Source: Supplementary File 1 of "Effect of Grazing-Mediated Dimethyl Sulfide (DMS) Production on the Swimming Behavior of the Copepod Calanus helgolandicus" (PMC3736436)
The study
The authors glue wild-caught adult female copepods by the back to a flexible hair, place them in seawater with microzooplankton prey and high or low DMS, film them, and measure how they divide their time between behaviors.

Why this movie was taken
It illustrates the semi-automated scoring of behavior from video. Left: grey-scale video of one tethered female, lit by infrared light (940 nm) in a dark room at 15 °C; no fluorescent marker. The hair is the tether. Right: a color-coded map of the change in pixel intensity between consecutive frames; it reports movement, not anatomy. No color scale is printed. Behavior is sorted into breaking (no movement), slow swimming (rhythmic beating of the feeding appendages) or fast swimming (including grooming and escape reactions). Recorded at 25 frames per second; the sequence is 40 s long. Scale bar 2 mm. The treatment in this clip is not stated.

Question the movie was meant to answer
What does the tethered copepod do over time, and how does the pixel-change map relate to its movements?

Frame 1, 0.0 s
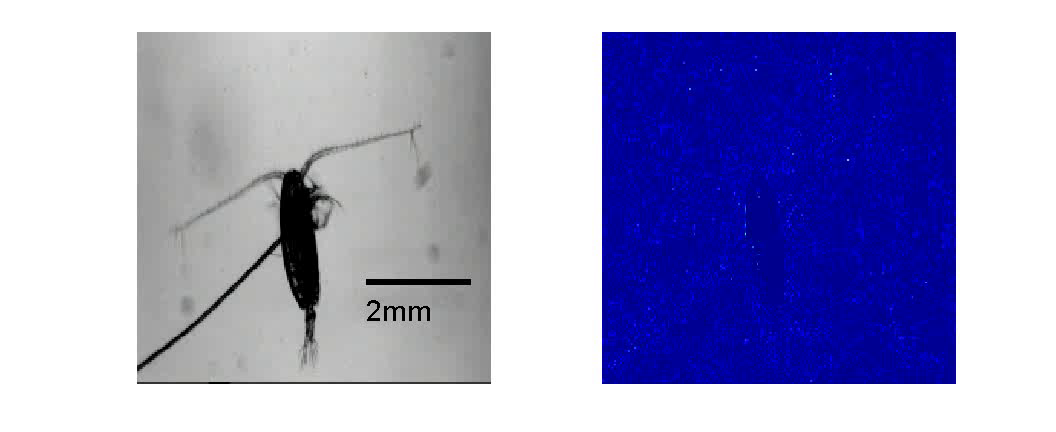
The animal is an adult female *Calanus*, held by a hair glued to her back so that swimming effort becomes limb movement without travel. In calanoid copepods generally, the paired antennules carry mechanosensory and chemosensory setae that detect water disturbance and dissolved cues. The short limbs under the head (second antennae, mandibular palps, maxillae and neighbours) beat rhythmically, drawing in water and food and propelling the body slowly. The thoracic swimming legs, with the urosome and antennules, power escape jumps. Microzooplankton grazing on algae can release DMS, so the study asks whether this chemical, a possible sign of prey, changes how she divides time between resting, feeding-type swimming and fast bursts. Infrared illumination probably leaves her behaving as in darkness.

At this moment she appears to be in a break: both antennules are spread wide, as in a sensing posture, the feeding limbs stand out from the ventral side of the head, and the urosome trails straight with its tail setae. The pixel-change map supports this, being almost uniformly low, with only scattered noise and a faint trace along her dorsal edge, and no concentrated signal at the limbs. One frame interval cannot show how long the pause lasts.

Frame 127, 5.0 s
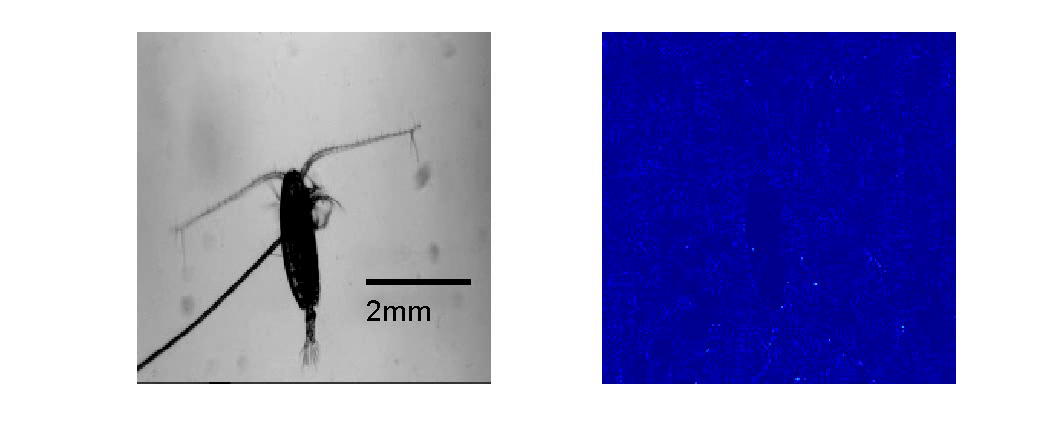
She holds the break for about 3.3 s, swims slowly for about 0.8 s, and is at rest again by 4.2 s, in almost exactly her starting posture. During the bout the feeding limbs blur along the ventral side of her head while both antennules stay spread from start to stop, and her body is carried about 0.1 to 0.15 mm headward. This fits slow swimming, with the limbs probably pushing and drawing water past her, rather than an escape jump, in which *Calanus* draws the antennules to its sides before the swimming legs stroke (PMC3384626). The urosome swings about 20 degrees ventrally as beating begins and stays flexed, probably to trim the pitch that ventral limb thrust would cause.

The pixel-change map lights up along the antennules, body margins and hair when she starts and again when she stops, because thrust shifts the whole animal against her flexible tether; signal on the antennules therefore need not mean they are beating. In between, it shrinks toward the limbs. When the limbs stop, she springs tailward and slightly past her resting place, and within about 0.2 s is nearly back there. The urosome straightens more slowly, as if muscle tone were fading. No trigger is visible.

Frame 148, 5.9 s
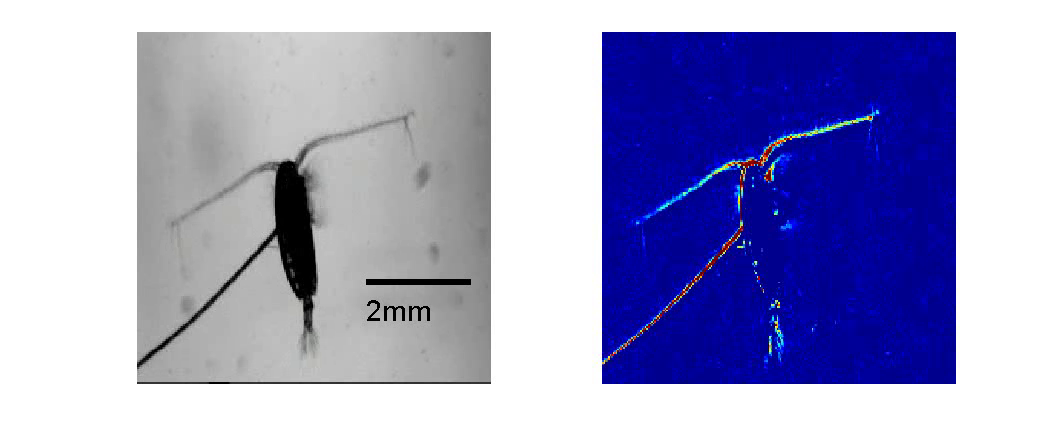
She holds the break until at least 5.8 s, then starts a new bout within about 0.1 s. The feeding limbs go from sharply resolved and motionless to a blur along the ventral side of the head, and her body is pushed roughly 0.2 mm headward and toward her back, bending the hair. In planktonic copepods these limbs beat at about 30 to 70 Hz (PMC6882890), faster than 25 frames per second can follow, so the blur hides one or more beats. Both antennules stay spread as they shift with her, which fits the onset of slow swimming better than an escape jump.

The map reports this launch mostly as whole-body displacement, strongest on the antennules, head, dorsal margin and hair. It marks almost only places that have just become darker: her advancing dorsal and head edges light up, while the places she has left do not. The limbs probably drive the movement yet score weakly, because blurring spreads them into a paler smear that darkens little. Map brightness therefore does not measure limb effort directly. The trigger is not visible; the start may be spontaneous or a response to an unseen cue.

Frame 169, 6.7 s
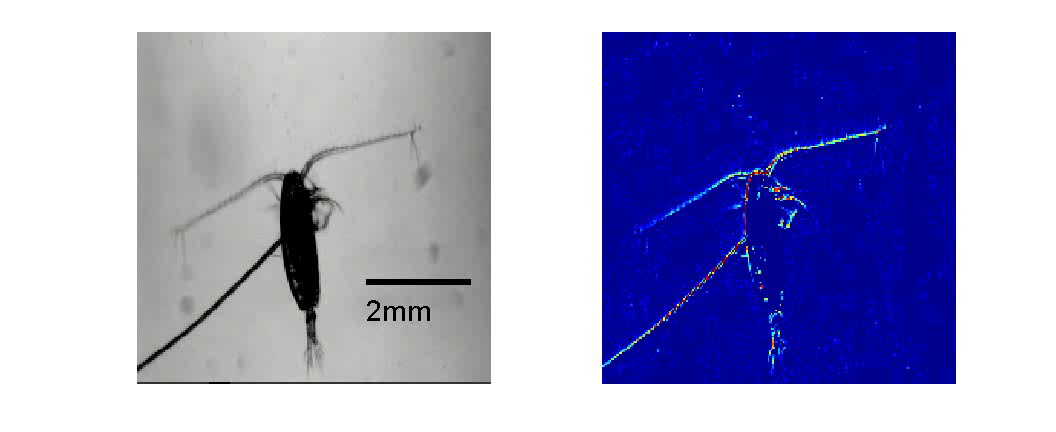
She sustains slow swimming for about 0.7 s, then stops beating at about 6.6 s. After the launch she eases about 0.08 mm back tailward and ventrally within about 0.15 s, then holds nearly still until about 6.6 s while the feeding limbs stay blurred. The first strokes from rest probably pushed harder than the sustained beat, whose thrust then balanced the pull of the bent hair. The urosome meanwhile swings ventrally and stays flexed, as in the first bout.

When the limbs snap back into their held-out pose, her body jumps about 0.2 mm tailward and ventrally, passing its resting place by about 0.1 mm, and by 6.7 s it has already come most of the way back. The hair supplies the recoil, but at her size and speed recoil alone should ease her to rest without passing it, so the limbs' last movement into the pause pose probably pushed her backward.

With her body steady, the map's signal shrinks to the feeding limbs, its shape differing between moments as different beat phases are sampled. Limb beating does register clearly, but starts and stops add whole-body displacement. At the stop the map first marks her tailward and ventral edges, then at 6.7 s her head and dorsal edges as she settles back, so this bright signal marks a stop, not stronger swimming.

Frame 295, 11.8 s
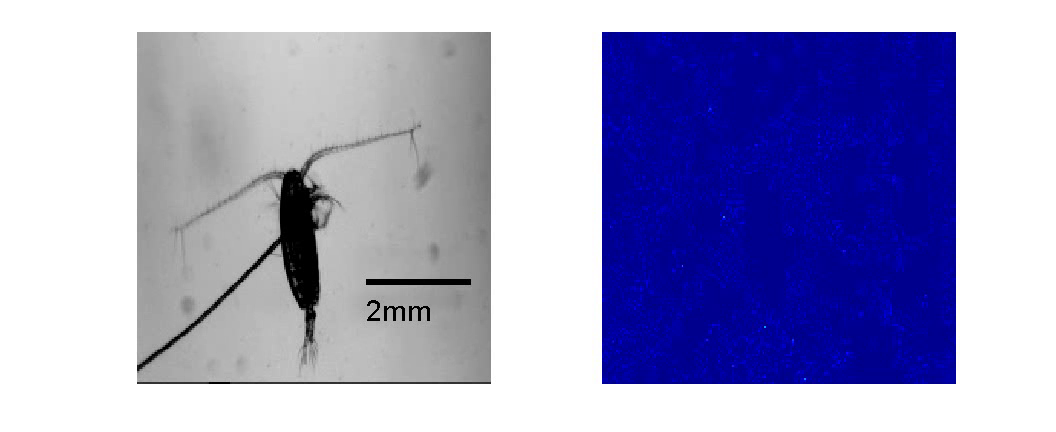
She settles into a break by 6.9 s, then makes two more short bouts, at 7.6 to 8.0 s and 9.2 to about 9.7 s, before resting through 11.8 s. Her swimming is intermittent: four bouts so far, of about 0.8, 0.7, 0.4 and 0.5 s, separated by pauses of only about 1 to 1.7 s. In the copepod *Acartia*, limb-beating bouts longer than about 0.1 s draw a feeding current, whereas shorter ones move little water (PMC3356345), so these bouts are probably long enough to pull water past her.

Each new bout repeats the same pattern. The feeding limbs blur, she jumps about 0.2 mm headward and toward her back, eases to about 0.12 mm, and on stopping springs roughly 0.1 mm past rest before settling within about 0.2 s. Both antennules stay spread, which again fits slow swimming. This stereotypy suggests one motor program switched on and off. The map marks each start and stop as a whole-body flare and the beating between them as signal at the limbs.

In the pauses her body and hair return to the same place, as expected of elastic recoil. The urosome swings ventrally in each bout and then drifts slowly back toward her dorsal side over a second or two; the faint tail signal at 8.4 and 10.1 s fits this slow relaxation.

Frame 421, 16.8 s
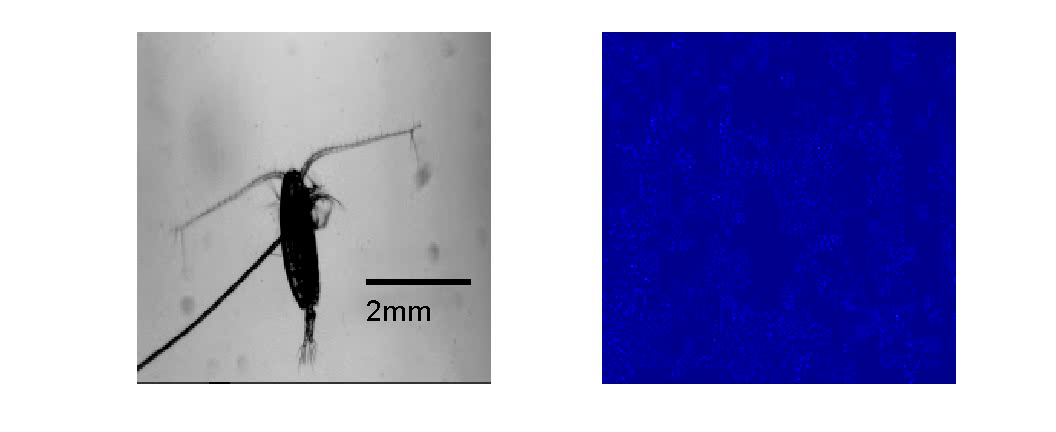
She stays at rest from 11.8 to 16.8 s, with no bout in between, so this break is already about 7 s long and far outlasts the earlier pauses of 1 to 1.7 s. The feeding limbs stay sharply resolved in the same pose, and the body and hair hold their positions, so there is no sign of thrust. The urosome's slow drift toward her back has almost run its course.

Both antennules remain spread. In calanoids generally, a pause stops the self-made feeding current and may make faint water disturbances easier to detect. A free *Calanus* that stops beating usually sinks, as in the swim-and-sink pattern of several calanoids (PMC10336373); the tether prevents this. Whether she is sensing, saving energy or simply between bouts cannot be told here.

The map stays at its background level. Its slightly stronger speckle at 16.0 s is spread across the field rather than following her limbs or outline, so it is image noise, not movement.

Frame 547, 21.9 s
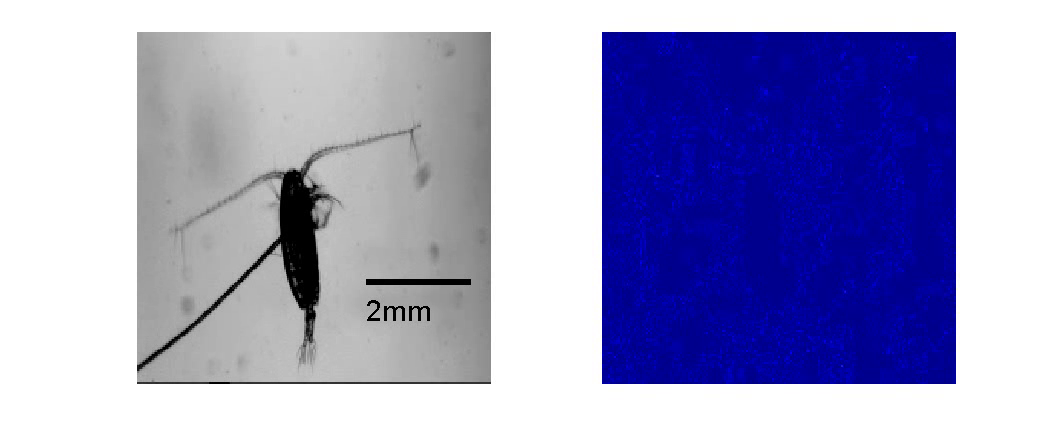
She remains at rest from 16.8 to 21.9 s, extending the break to about 12 s since beating stopped at 9.7 s, roughly ten times the pauses between her early bouts. The feeding limbs keep the same sharply resolved pose, and the antennules, urosome and hair do not shift, so nothing indicates thrust.

Her change from frequent short bouts to prolonged stillness shows that the bout rhythm is not regular. Lower drive to the limb muscles, quiet sensing or a spontaneous behavioral switch could each explain it; no cue is visible.

The map stays at background, with speckle weakest inside her opaque body and no limb outline. That fits image noise and supports scoring this time as breaking, though it cannot reveal internal activity such as heartbeat or gut movement.

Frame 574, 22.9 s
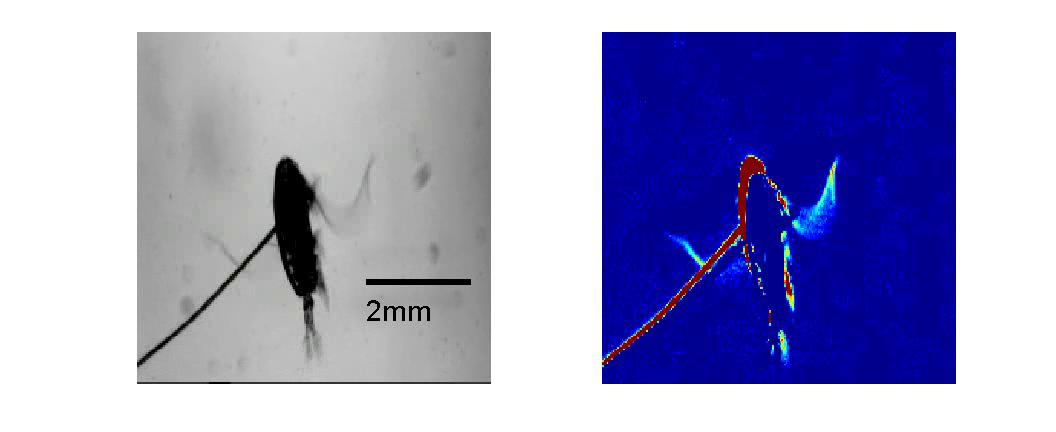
She breaks the long pause with an abrupt fast movement, most likely an escape-type kick. She is still in her resting pose at 22.8 s, but by 22.9 s both antennules have left their spread posture and are blurred while swinging tailward. Their outer ends lag and curve headward, probably bent by drag. The feeding limbs no longer stand out in their resting pose, and new blurred projections along the rear ventral side are probably swimming legs swept back. In copepod escapes the antennules are drawn to the sides of the body and the swimming legs then stroke (PMC3384626); folding the antennules cuts drag.

Thrust displaces her about 0.25 mm headward and dorsally, bending the hair. Involvement of both antennules argues against simple grooming, though one moment cannot exclude it.

The map marks the advancing head, hair and antennules but not the antennules' vacated positions, as before, because it scores places that darken rather than those that clear. No trigger can be identified. A small particle drifting at about 0.1 mm/s lies some 0.6 mm headward of the tip of the dorsal antennule just before the kick; it is a possible but unproven cue, and a hydrodynamic cue or a spontaneous start remains possible.

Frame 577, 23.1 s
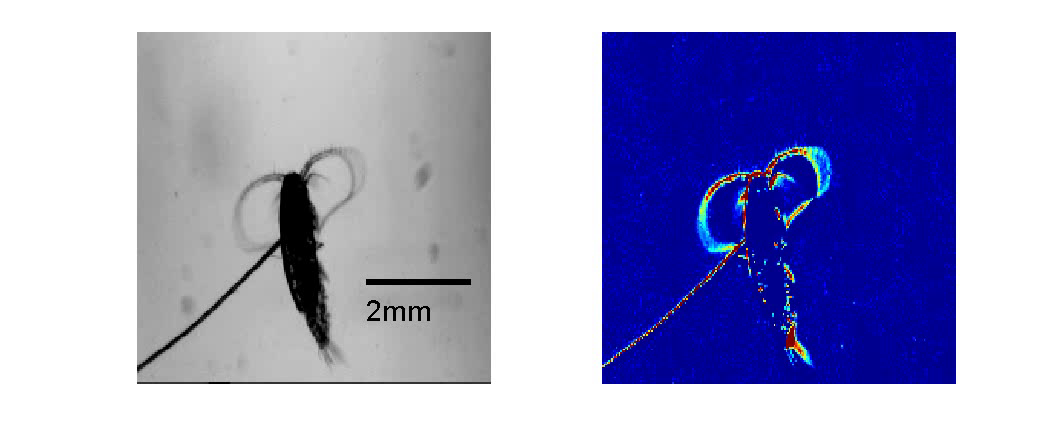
She finishes a kick and begins resetting for another stroke or for rest, all within about 0.2 s. The antennules first fold tailward, the ventral one making a tight loop beside her body and the other no longer distinct, while the swimming legs sweep back past the rear of the prosome. Both antennules then reopen from their bases, their outer parts trailing in curves, probably bent by drag. Full folding and reopening of the pair strengthens the escape-type reading over grooming.

She has meanwhile moved about 0.3 mm tailward and slightly ventrally, to near or just past her resting position. The hair's recoil probably did most of this, helped perhaps by the limbs' recovery stroke. Her urosome now bends ventrally, probably by active flexion, though overlapping legs may contribute to its thickened outline.

The map marks the new antennule and tail positions but not the space her head vacated, supporting a bias toward newly darkened areas. It therefore captures recovery as well as thrust.

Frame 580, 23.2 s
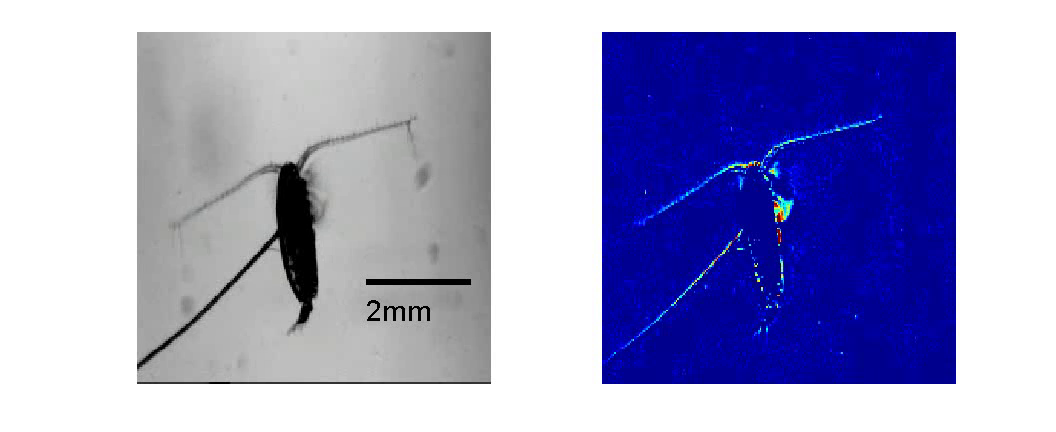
She completes the kick's recovery and goes straight into what looks like slow swimming, neither resting nor kicking again. Within about 0.1 s both antennules open from their bases outward until only the tips still trail, restoring the wide posture that spreads their sensory setae. The rear ventral outline smooths as the swimming legs probably fold forward to their resting place. The urosome swings from ventrally bent, through straight, to bent dorsally. This quick reversal is probably muscular, perhaps helping to correct body pitch, although water drag may add to it.

The feeding limbs now blur along the head's ventral side, and she has moved about 0.2 mm headward and slightly dorsally, much as in earlier bouts. Renewed limb thrust probably pushes her there, with some tether rebound possible.

The map first lights up her dorsal edge, antennules, urosome and hair, then fades to a patch mainly at the feeding limbs as her body steadies. The antennules' vacated loops again leave no signal.

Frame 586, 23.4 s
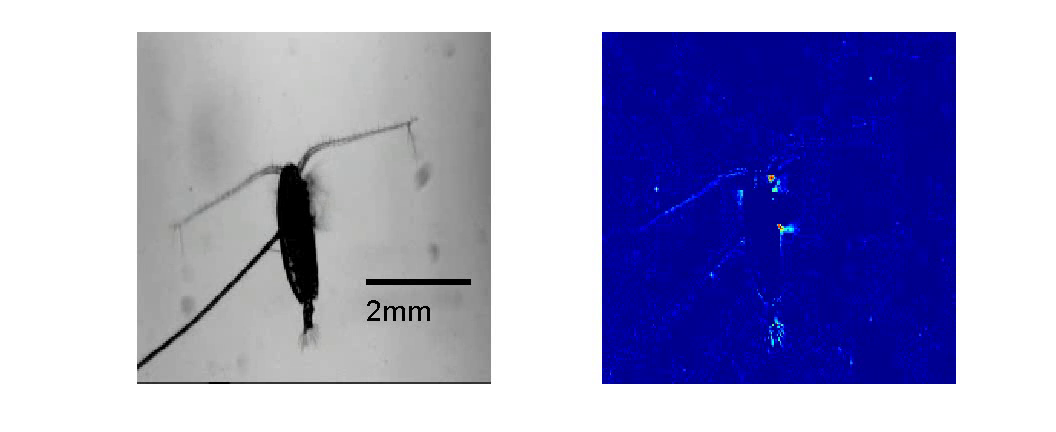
She settles from the kick toward steady slow swimming. The dorsal bend of her urosome is gone within about 0.1 s: it swings back in line with the prosome, with its tail setae fanned out, and is still straight at the end of this interval. Opposing trunk muscles probably straighten it, aided by elastic recoil and perhaps by water flow past the tail. The ventral-to-dorsal-to-straight sequence may correct posture or pitch, though its function is not shown and a few tenths of a second are too short to call it settled.

The feeding limbs stay blurred and both antennules stay spread. Her body eases tailward by only a few hundredths of a millimetre, so limb thrust is probably close to balancing the bent hair's pull again.

The map flares at the urosome's new position, not its vacated one, then fades to weak tail signal and separate patches at the front and rear of the beating limbs. At that flare, postural movement outscored propulsion, so signal location matters as much as total intensity for identifying behavior.

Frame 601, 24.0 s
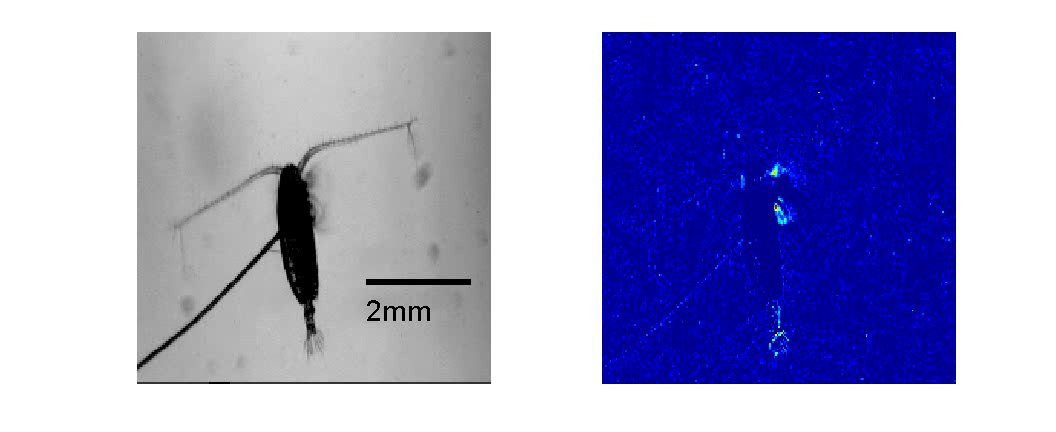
She sustains slow swimming after the kick, with the feeding limbs blurred along the ventral side of her head and both antennules spread. Her tail is not yet settled: the urosome flicks toward her back again at about 23.4 s, more weakly at 23.6 s, and then swings to a slightly ventral position by 23.7 s, where it stays. The shrinking flicks look like a damped correction of posture after the kick, probably muscular, though flow may contribute. With the 23.4 s flick her body also slips a few hundredths of a millimetre tailward and recovers, as the map shows by lighting her whole outline, then her ventral and dorsal edges, before returning to the limbs alone by 23.9 s.

The limbs' feeding current can be seen directly. A small particle just off the dorsal antennule is drawn across the line of the antennule and toward her dorsal side, speeding up from about 1.5 to 4 mm/s between 23.3 and 23.7 s, whereas it had drifted at only about 0.1 mm/s while she rested.

The map's limb signal twice runs through much the same sequence: a patch at the front of the limb group, a broad crescent, then separate front and mid-limb patches. This supports a regular beat, probably driven by a rhythmic motor program, but because sampling is slow relative to the beat, the roughly 0.3 s repeat is probably stroboscopic rather than the true period.

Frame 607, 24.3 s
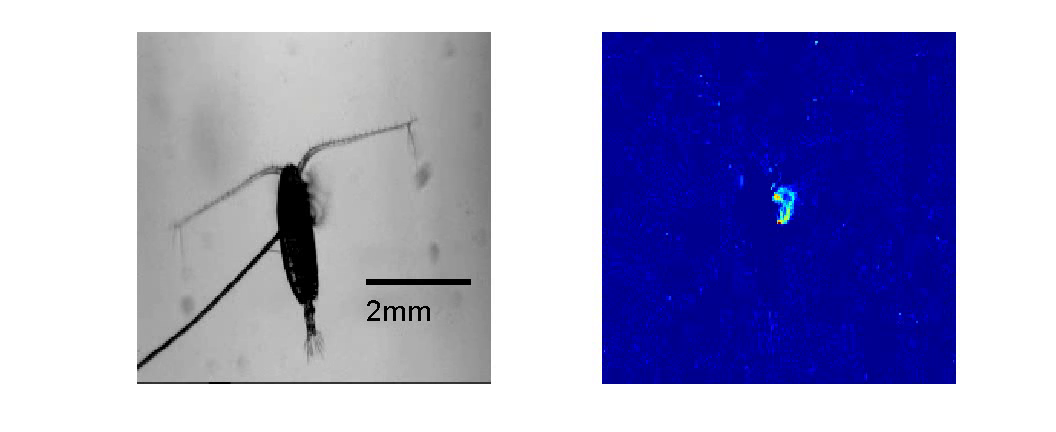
She keeps swimming slowly, now for about 1.1 s since the kick, already longer than the 0.7 to 0.8 s bout timed earlier. The feeding limbs stay blurred, while the prosome, spread antennules and hair hold position, so average thrust probably still balances the hair's pull. The urosome's slight movement at 24.0 s dies away without a lasting change in posture, suggesting that her trim after the kick has now settled.

The map's signal moves from separate front and rear patches, to a pair at the front, then to a broad crescent spanning the limb group. Different limbs, or different parts of their strokes, are therefore changing at different moments. This fits coordinated beating with phase offsets, as known in calanoid feeding limbs, but sampling is too slow to establish the stroke order. A faint spot recurring on the dorsal edge of her head probably reflects tiny rocking from the beat. Strong, localized limb signal with a quiet body again marks slow swimming.

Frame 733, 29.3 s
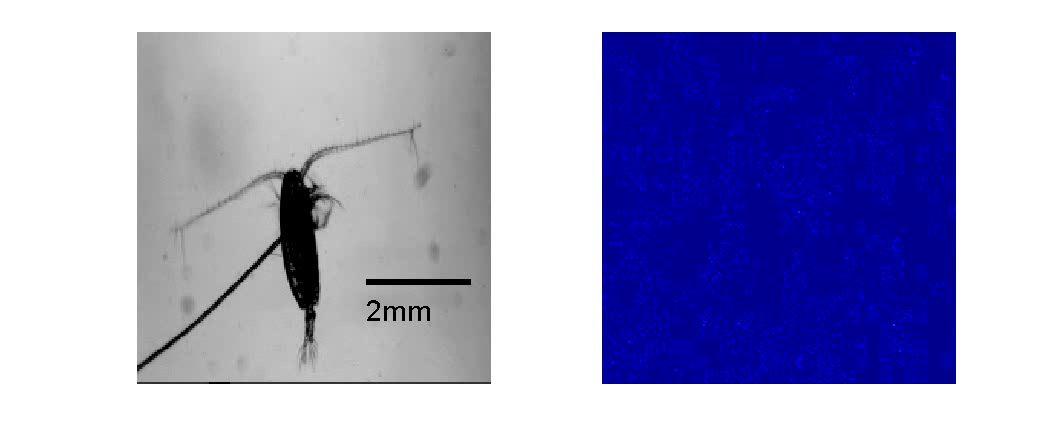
She stops her post-kick swimming at about 24.5 s, so that bout lasted about 1.4 s, and she then rests through 29.3 s without another bout. The feeding limbs go from a blur to sharply resolved limbs held out from the head in their usual pause pose. Her body springs about 0.2 mm tailward and ventrally, some 0.1 mm past its resting place, and settles back within about 0.2 s, the same stop she made after each earlier bout.

The kick therefore did not start prolonged swimming or repeated escape: within about 1.7 s of its start she was resting again with both antennules spread. Her motor drive fell back quickly, whether the kick was spontaneous or evoked.

The map flares over her body at the stop, then loses its limb signal and falls to background. A faint tail trace at 25.1 s marks the urosome relaxing slowly dorsally; its later quiet supports scoring a break. The few particles that can be followed ahead of her head still drift tailward at about 0.5 mm/s just after the stop and slow to about 0.1 mm/s within three seconds, probably the feeding current dying away.

